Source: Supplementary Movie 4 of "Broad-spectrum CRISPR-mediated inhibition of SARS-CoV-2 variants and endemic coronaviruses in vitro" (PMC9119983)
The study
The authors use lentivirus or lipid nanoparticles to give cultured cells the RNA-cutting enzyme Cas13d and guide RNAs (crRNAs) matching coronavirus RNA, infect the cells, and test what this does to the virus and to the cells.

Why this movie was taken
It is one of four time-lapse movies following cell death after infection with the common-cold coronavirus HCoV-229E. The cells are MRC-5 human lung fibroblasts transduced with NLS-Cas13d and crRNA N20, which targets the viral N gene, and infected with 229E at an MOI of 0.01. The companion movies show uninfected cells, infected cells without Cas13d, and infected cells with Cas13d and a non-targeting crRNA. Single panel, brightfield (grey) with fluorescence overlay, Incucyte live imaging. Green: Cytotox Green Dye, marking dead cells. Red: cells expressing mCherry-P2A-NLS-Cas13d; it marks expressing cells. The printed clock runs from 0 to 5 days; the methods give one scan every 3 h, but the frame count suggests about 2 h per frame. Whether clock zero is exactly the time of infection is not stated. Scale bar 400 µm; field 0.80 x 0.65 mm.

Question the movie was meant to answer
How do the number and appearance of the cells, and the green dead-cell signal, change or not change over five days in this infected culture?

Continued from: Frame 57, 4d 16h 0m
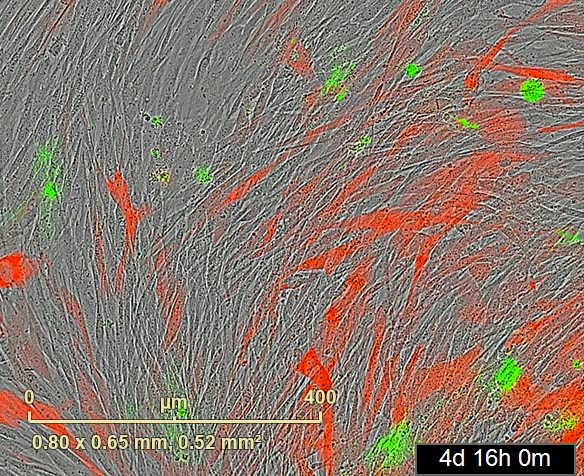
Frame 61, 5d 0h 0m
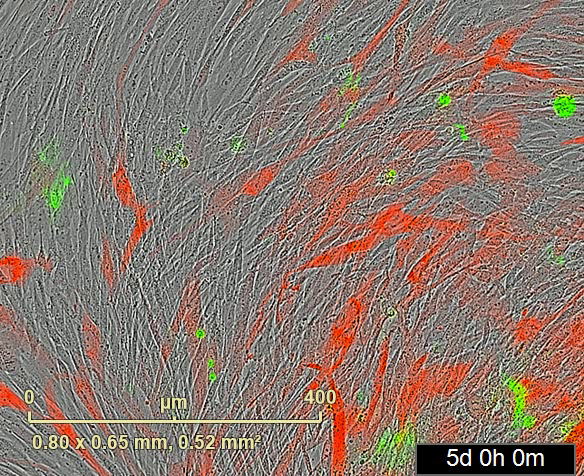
The fibroblasts reach five days as a confluent, aligned sheet, with only scattered death and no lytic focus. The recent rise in losses does not build into a wave: total Cytotox area falls by about a quarter from 112 h to 120 h. The large lower-right Cytotox patch stretches along the cell stream and the lower-edge patch dims, so moving cells are probably shearing and dispersing remains. Left of centre, the smaller remnant loses most of its mCherry by 118–120 h, completing its slow death, and the larger one beside it loses about half its Cytotox signal, probably as its nucleic acid disperses or degrades. Small, compact Cytotox bodies low on the left are either apoptotic fragments or the earlier diffuse debris drawn together. A pale, rounded body low in the centre, evident by 118 h, is mostly Cytotox-negative and unresolved.

Living mCherry cells still change shape: one low in the centre narrows into a spindle as its neighbour broadens. The infected companion cultures are by now clumps of Cytotox-positive remains, both without Cas13d and with the non-targeting guide. Survival here thus fits N20-guided Cas13d suppressing viral spread, including by cutting output from expressing neighbours that might otherwise infect dim cells. Viral RNA or titre from this culture is still needed to exclude poor infection.

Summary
MRC-5 fibroblasts crawl, pull on one another, divide and align until they fill the substrate. Virus spreading from the few cells infected at MOI 0.01 could interrupt this; Cas13d guided to N could cut genomic and subgenomic viral RNAs.

The culture began sparse at 0 h, with Cytotox in small patches that probably came with transduction. By 1d 16h the cells formed a network of strands, which they repeatedly broke and rebuilt through protrusion, contraction and rear retraction. They had partly bridged the central gap by 2d 8h and formed an almost continuous, aligned sheet by 3d 12h. Brief rounding, and apparent metaphase plates near 4d 0h and 4d 14h, suggest that division contributed.

Deaths stayed local. The clearest was one mCherry cell that crumpled at 2d 8h, fragmented by 2d 10h, then lost mCherry as Cytotox spread at about 2d 14h–2d 16h, as expected of apoptosis followed by membrane rupture. Similar losses became more frequent from about 3d 14h to 4d 16h, yet neighbours stayed spread. At 5d the sheet was still confluent.

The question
Cell coverage rises from about 30% of the field (0 h) to 65% (1d 6h), about 90% (2d 0h) and near-confluence after 3d, and the sheet persists at 5d; cell number almost certainly rises too, though cells were not counted. Cytotox changes far less, staying near 1% of the field (about 0.5–1.5%). Its patches move, gather, disperse and are joined by scattered new deaths, especially after 3 d, without a spreading lytic focus.

The companion movies show what was avoided. Uninfected cells also become a confluent sheet. Infected cells without Cas13d nearly fill the field by about 2d 12h, round up and retract from about 2d 20h–3d, and are mostly Cytotox-positive clumps by 4d 12h–5d (Cytotox from about 0.1% to 6% of the field). Infected cells with Cas13d and the non-targeting guide grow less densely, start to thin after 2d and have largely collapsed by 3d 12h. In other work 229E also damages MRC-5 cells visibly from day 3 (PMC11218498). Survival here therefore goes with the N20 guide, not with Cas13d expression alone. Each condition is one field, and nothing in the movie measures virus, so RNA or titre must still exclude poor infection.

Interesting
1. Most deaths that could be followed were in mCherry-positive cells. Cas13d burden, or collateral RNA cutting once it engages an abundant target, as reported for CasRx (PMC12466237), could kill some expressers. Confidence is low, because labelled cells are easier to track. Test: track death against mCherry level, with and without virus, using N20, non-targeting crRNA and catalytically dead Cas13d.

2. mCherry-dim cells take over one side of the final sheet. The labelled share of cell area stays near three-quarters until 2d 0h, falls to a little over half by 2d 12h and then holds steady. The fall is confined to the left half (about 75% to 30%); the right half ends as labelled as it began. Local outgrowth or entry of dim cells therefore fits better than general silencing or dilution. These dim cells survive without much visible Cas13d, so they may be sheltered by expressing neighbours, protected by expression too low to see, or uninfected. Confidence is high for the trend in this field, low for the cause. Test: lineage tracking, vector copy number, and dsRNA staining of dim cells at different distances from bright ones.

3. Living fibroblasts apparently tow, gather and disperse Cytotox-labelled remains, one ball moving about 100 µm in 4 h, and one late corpse fades within hours. They may engulf some, as fibroblasts can (PMC5712531), so dye area may misstate death. Confidence is high for movement, low for engulfment. Test: confocal imaging with membrane and pH-sensitive corpse labels, with phagocytosis inhibitors.

